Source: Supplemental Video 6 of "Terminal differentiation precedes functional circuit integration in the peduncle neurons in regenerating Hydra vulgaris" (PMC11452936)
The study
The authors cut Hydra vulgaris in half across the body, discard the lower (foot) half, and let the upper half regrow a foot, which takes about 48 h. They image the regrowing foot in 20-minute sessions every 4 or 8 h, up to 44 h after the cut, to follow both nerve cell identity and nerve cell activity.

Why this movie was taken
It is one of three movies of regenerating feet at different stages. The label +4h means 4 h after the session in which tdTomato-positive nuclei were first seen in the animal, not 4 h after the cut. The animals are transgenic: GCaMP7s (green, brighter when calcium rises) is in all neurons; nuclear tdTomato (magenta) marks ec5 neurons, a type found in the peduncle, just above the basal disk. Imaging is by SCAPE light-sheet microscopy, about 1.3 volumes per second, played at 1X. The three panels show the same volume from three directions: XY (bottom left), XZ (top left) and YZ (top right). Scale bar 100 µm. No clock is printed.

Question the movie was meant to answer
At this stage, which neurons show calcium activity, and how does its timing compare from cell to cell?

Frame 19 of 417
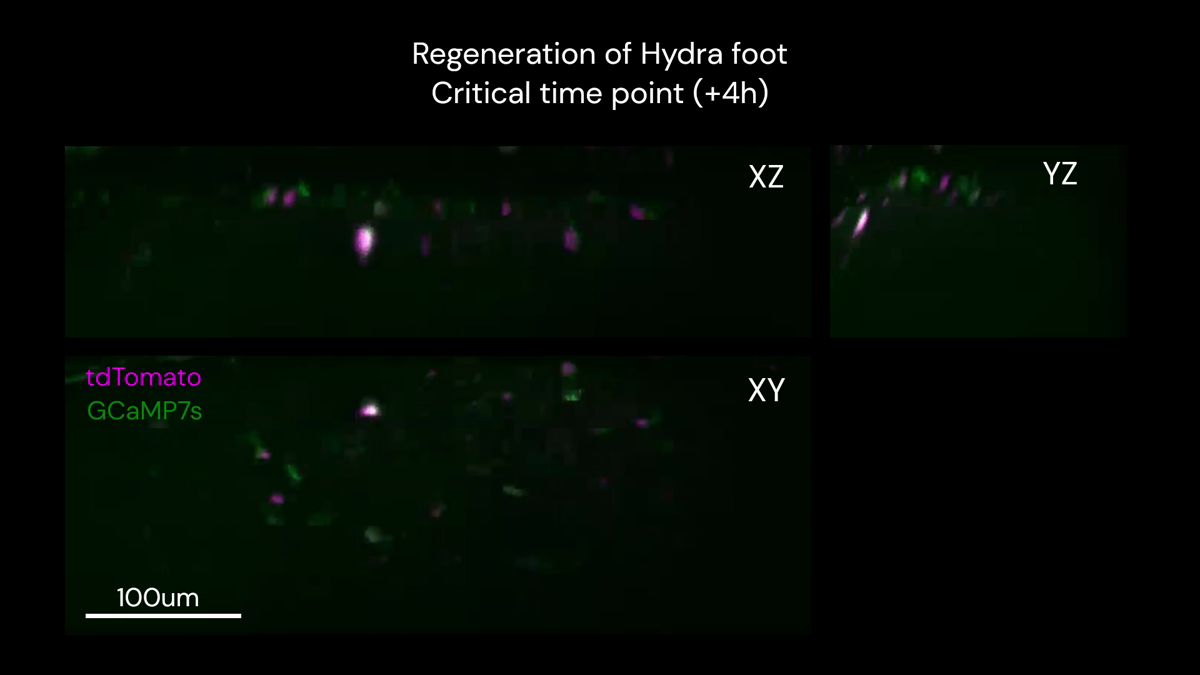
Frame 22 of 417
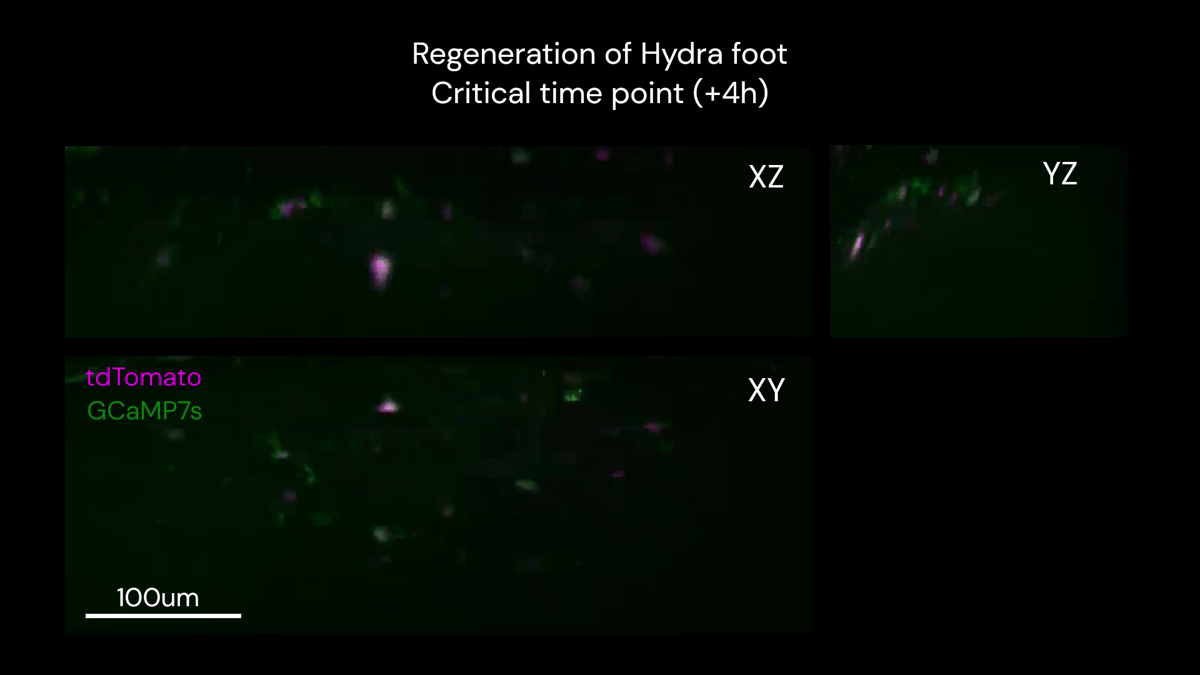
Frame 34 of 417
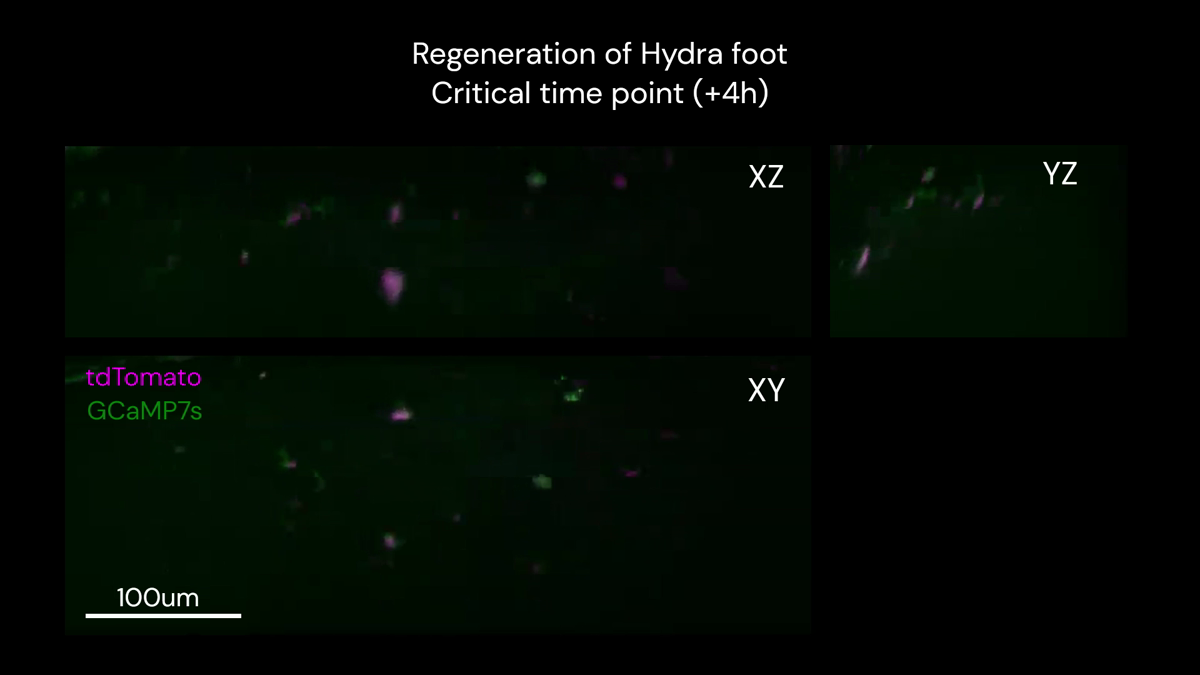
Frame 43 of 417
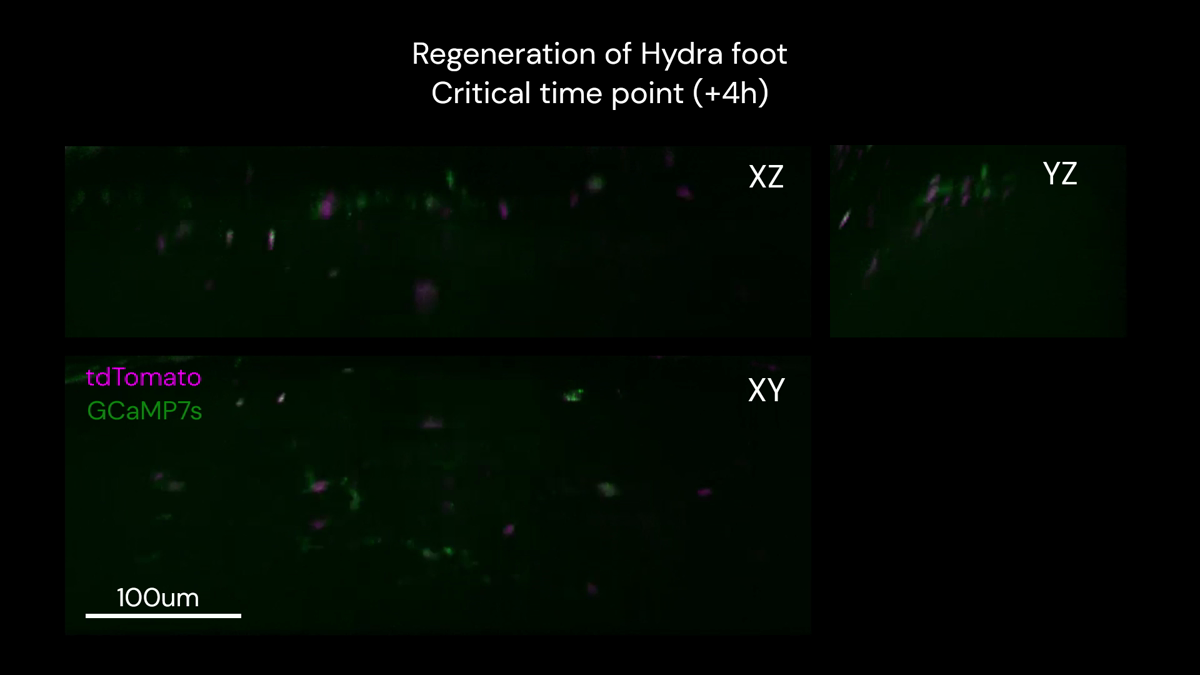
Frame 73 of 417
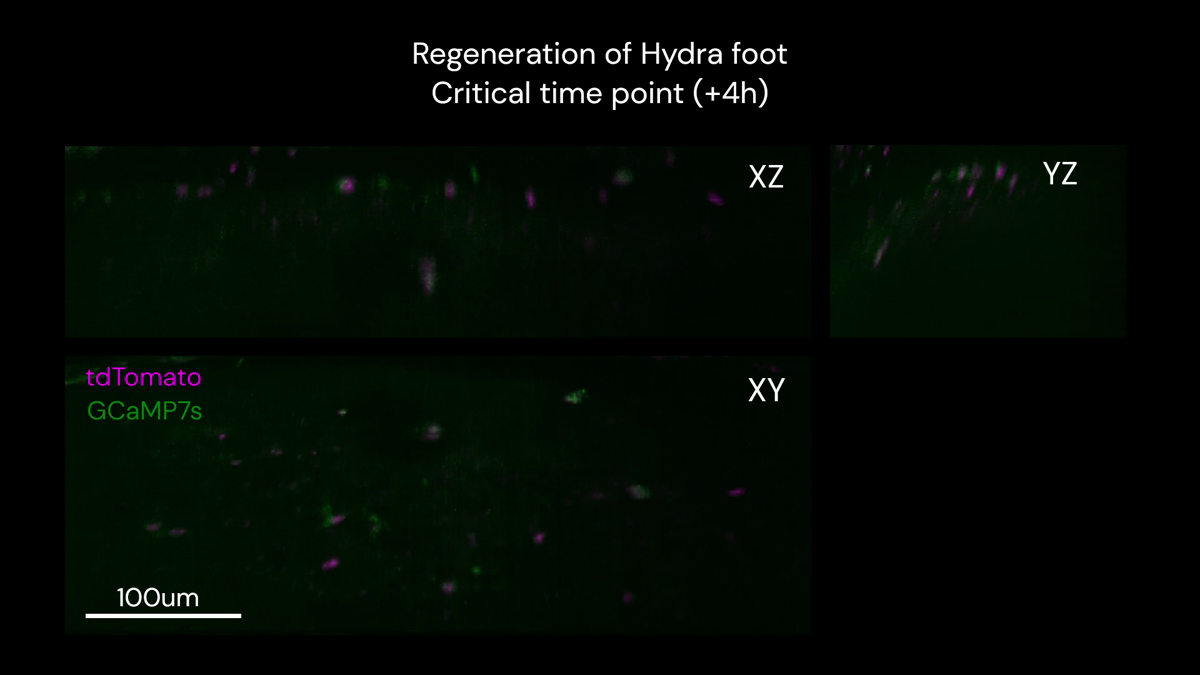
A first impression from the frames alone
Neuronal structures without clear tdTomato fire in step with ec5 neurons. Frames: the curved process and the string of spots brighten and fade with the ec5 cells at frames 19, 43, 217, 261, 308 and 319, with no matching nuclear tdTomato. Inference: they may be another contraction-burst neuron type in the same network, or future ec5 cells that have joined the activity before the marker is visible, meaning activity could precede identity. With the silent ec5 cell, this would make identity and participation separable in both directions. They could also be neurites of marked cells.

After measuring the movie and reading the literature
Unmarked foot structure fires with marked neuron
In a Hydra regrowing its foot, one calcium-active structure with no detectable red nucleus lit up together with a red-marked foot neuron at 4 of that neuron's 5 clear onsets, which fits the source paper's own report that unmarked neurons join this activity.

The decisive test, tracing the structure in three dimensions to a nucleus and following it to a later session, cannot be run on these files. What follows is about one structure in one animal, plus one spot.

The first reader saw green structures without red nuclei brighten with marked ec5 neurons. For the curved process this holds, with limits. I tracked the upper ec5 nucleus through 139 volumes and measured the process about 21 µm away. The two signals co-vary (r=0.53 in 116 volumes; 0.50 once five control boxes are removed, against 0.22 by time shift). The codec sharpens the whole picture every 36 frames, so I counted onsets away from those refreshes. The ec5 cell had 5, the process 7, and 4 were joint: frames 20, 134, 251 and 320. The best time shift gave 3, so the count alone is modest. The process rose alone three times and the ec5 cell once.

The spot near the shallower ec5 cell is weaker. It co-varies slowly with that cell (r=0.60), but their joint onsets, 2 of 8, do not beat chance, and boxes nearby give r up to 0.49. The string of spots at 44-53 appears as that ec5 cell shifts. I do not count either as a cell.

Is the process an unmarked neuron? In 30 of 30 quiet volumes its site lacks the red that the neighbouring nucleus keeps. It lies at about the same depth, has a wide centre with arms, and shows a green bridge to the marked cell in about 1 of 62 active volumes. A separate unmarked neuron is my best reading, at 55%; a neurite of a marked cell is next, at 33%.

What it means is already published. The paper says about 12% of active peduncle neurons are unmarked and likely ec1A, and it plots unmarked and mixed pairs as highly correlated at this stage. Fig 3d seems to show this very process, uncircled. In intact animals ec1A and ec5 coordinate in contraction bursts.

That these are future ec5 cells, active before their marker, is not supported. No red appears at the site; unmarked cells are poorly correlated before and at first marker expression; and Hym176C rises with or slightly before Innexin2 in pseudotime. It is not excluded for this one structure. The other movies did not show the same thing or could not test it. Cell type and mechanism are untested. As new, only one trace remains.

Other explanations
1. Neurite of U or of another marked cell, about 33%. For: Hydra neurites run in bundles past other cell bodies; zero lag. Against: dark gap and soma-like shape; solo onsets, which fit a neurite of another cell better than one of U. The spot E and the 44-53 string are more likely neurite pieces than cells (inference).
2. Future ec5 cell active before its marker, about 5%. For: marked cells still increase. Against: no red appears here; correlation before and at first marker is low; in pseudotime Hym176C rises with or slightly before Innexin2.
3. Unmarked neuron merely brightened by codec, motion or focus, about 7%. For: some control boxes follow U, and the strict count is small. Against: r stays 0.53 outside refreshes and 0.50 with controls removed.

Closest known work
Nearest: PMC11452936 (opened, read): same experiment, plots synchrony of unmarked with marked neurons in 5 animals. What is left as new: only the trace of this one structure. PMC8144215 (opened, passages): ec5 neurons fire together, ec1A neurons fire together, and the two circuits coordinate in contraction bursts; intact animals. PMC10942621 (opened, passages): new nerve cells join neurite bundles laterally; no activity from this site. PMC10770230 (opened, passages): review; cites Lovas and Yuste 2021 on synchronization during reassembly, not opened.

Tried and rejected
Common-shift tracking of B failed before about frame 190 (9); B was tracked again by its own red (34, 39). Whole-field green mean follows codec refreshes (3). Volumes 62-65 were dropped from onset counts because the tracker left U. Frames 218 and 254 (refresh), 170 and 299 (U near the label edge) were not counted. My first report called the spot E co-active with B; its onset test failed (39), so that is withdrawn. It also said control boxes do not follow U; two do in part (38). The silent cell S has too little cytoplasmic green to use (21). A first 0 h run failed for memory (29). The ring tests in other movies cannot separate cells from neurites (34).

